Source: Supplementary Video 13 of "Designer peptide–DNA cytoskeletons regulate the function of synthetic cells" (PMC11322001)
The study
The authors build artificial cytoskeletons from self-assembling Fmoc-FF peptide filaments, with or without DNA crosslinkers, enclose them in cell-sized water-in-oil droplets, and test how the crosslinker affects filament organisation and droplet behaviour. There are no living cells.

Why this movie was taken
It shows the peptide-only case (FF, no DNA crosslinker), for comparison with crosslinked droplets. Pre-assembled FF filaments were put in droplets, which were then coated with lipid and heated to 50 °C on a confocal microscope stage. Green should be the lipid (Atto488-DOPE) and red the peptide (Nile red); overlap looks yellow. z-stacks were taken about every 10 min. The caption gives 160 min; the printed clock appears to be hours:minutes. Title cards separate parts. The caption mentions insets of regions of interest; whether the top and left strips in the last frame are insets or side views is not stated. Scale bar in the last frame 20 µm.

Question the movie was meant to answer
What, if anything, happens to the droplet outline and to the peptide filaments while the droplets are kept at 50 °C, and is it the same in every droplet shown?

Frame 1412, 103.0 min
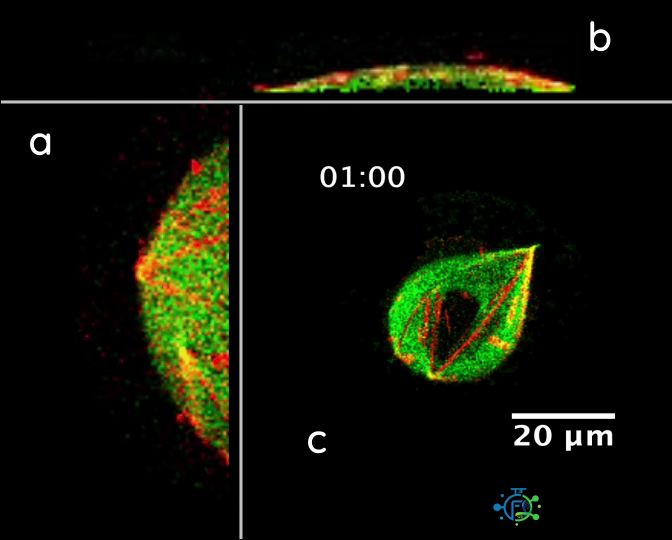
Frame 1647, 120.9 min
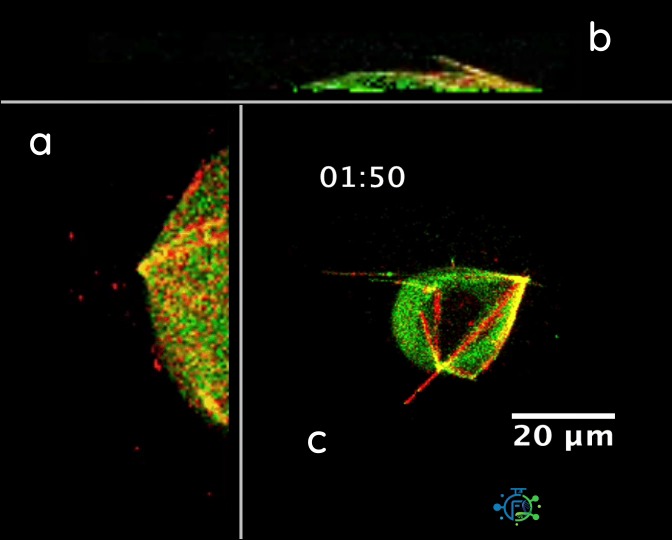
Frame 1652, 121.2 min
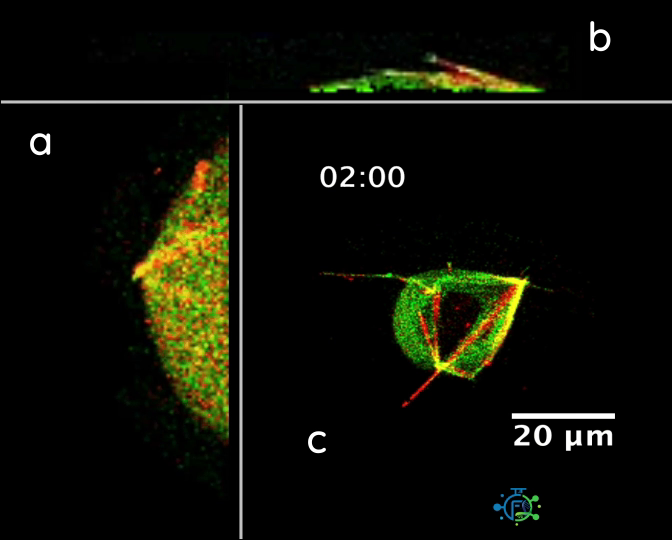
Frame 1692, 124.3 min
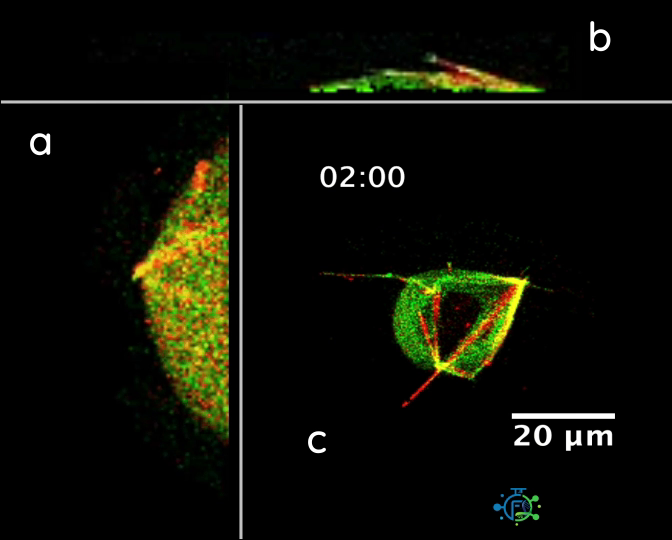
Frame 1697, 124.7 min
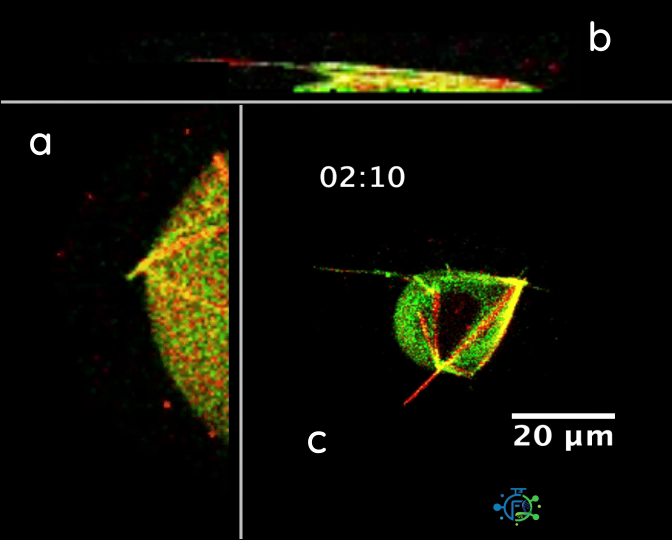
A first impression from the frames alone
Corner recoils before the opposite end of the same bundle protrudes; combined length is roughly conserved. Seen: between 01:10 and 01:20 the sharp corner falls back by about 4 µm. By 01:30 a straight spike of about 10 µm stands at the opposite end, in line with the long bundle. Spike plus inside segment is about 34 µm, against 32–33 µm for the bundle before. Inference: interfacial tension at the corner may have pushed a stiff pre-formed bundle through the far side like a piston, so that protrusion was driven by the boundary and not by growth. Tilt and 10 min sampling limit this.

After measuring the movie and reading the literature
Shrinking droplet and an emerging fixed-length fibre
In one of three heated droplets, a sharp corner falls back about 4 µm and, one time point later, a stiff peptide bundle that had run to that corner sticks out 7–9 µm at its other end with nearly unchanged length, while all three droplets lose visible area.

This is one event: one bundle in one of three FF droplets. The tests that would settle its cause (3D length, fast stacks, bleached marks) cannot be run on the file.

Against a stationary lipid dot, the sharp corner of droplet c falls back 4.4 µm between 1:10 and 1:20. By 1:30 a straight spike stands at the opposite apex, within 3° of the bundle inside and 7–9 µm long. Projected end-to-end length is 32.3 µm just before and 34.6 µm after, then flat for 70 min; a fixed red threshold gives 33.8 and 35.5 µm. So the finding is largely there.

Four measurements speak against its simple form. At 1:20 the length dips by 2.7–4.5 µm. At 1:30 it is 1.5–2.3 µm longer than before. At 1:20 the bundle end has already left the corner. Two other spikes are already out in that frame, so the order holds for one spike at ten-minute sampling. In the A′ droplet of Video 14 where the comparison could be made, a spike forms with no recoil opposite.

A preformed bundle sliding out fits better than growth, which should not come in one step and stop, and better than simple membrane retreat, since the new tip lies outside the old outline. That is inference; tilt or a swap between neighbouring bundles remains possible, and a corner piston is not shown. The authors propose release of bending energy. Most of the visible bow of this bundle had gone before the spike, but out-of-plane bending is hidden.

The droplet also shrinks: c loses about 47% of its footprint, a 28%, b 15%. Three of three FF droplets shrink and spike; five of five Am-A′m droplets lose 1–8% without evident spikes; both A′ droplets in panel c of Video 14 shrink by half and spike. Supplementary Fig. 42d shows FF droplets getting smaller at 60 °C as spikes appear. This is only a correlation. Droplet b spikes after about 5–10% loss, overlapping the Am-A′m range, so shrinkage alone does not separate the groups, and crosslinker and fibre length vary with it.

Protrusion is the paper's own result, and this droplet is in Supplementary Fig. 42a. The nearest outside work has actin bundles longer than their vesicle protruding at both ends (PMC7680900). What is left is a single bundle's bookkeeping and an unremarked loss of droplet size. I rate it a new case of a known kind.

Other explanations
1. Release of fibre bending energy (the authors' account), about 40% as a contributor; it can act together with shrinkage. For: the bundle is bowed early. Against for this bundle: projected sagitta fell from 2.70 µm (0:40) to 1.07 µm (1:00) and was 1.07–1.17 at 1:10–1:20, so most in-plane bending had gone before the spike. Out-of-plane bending is hidden.
2. A different bundle swung into line, 15–20%. For: several bundles meet at apex and corner, and the 1:20 length does not fit. Against: spike and inside segment form one nearly straight line.
3. Tilt alone, spike previously outside the imaged range, 10%.
4. Growth, 8%. For: 1.5–2.3 µm gain. Against: one step, then flat length.
5. Drift or splice: excluded for the event by the stationary dot and one image change per time point.

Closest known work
PMC11322001 (source, opened): the same droplet and spike, explained by bending energy; no length, recoil or shrinkage analysis.
PMC7680900 (opened at passages), nearest outside paper: fascin–actin bundles in small giant vesicles, some longer than the vesicle diameter, protrude from both ends. Same: bundle length against container size. Differs: bundles assemble inside a bilayer vesicle; no shrinkage, no corner retreat.
PMC12709404 (opened at passages): simulated vesicles with active filaments at different volumes; differs in being simulated and self-propelled.
Left as new: only the end-to-end bookkeeping of one bundle and the measured shrinkage. Other hits were seen as openings only.

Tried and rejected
Drift or splice: rejected. Red mass balance as a growth test: unusable, since total red jumps from 621 to 1158 between 1:20 and 1:30. Same sequence in droplets a and b: no single bundle can be followed end to end. Video 14 panel c, larger droplet: spike at lower right while the left corner stays sharp, against recoil as a general step. Shrinkage threshold for spikes: none found. Area of droplets a and b at thresholds 40 and 60: masks fragment, so only threshold 25 is used for b. 3D length: side strips show droplets a and b, not c.

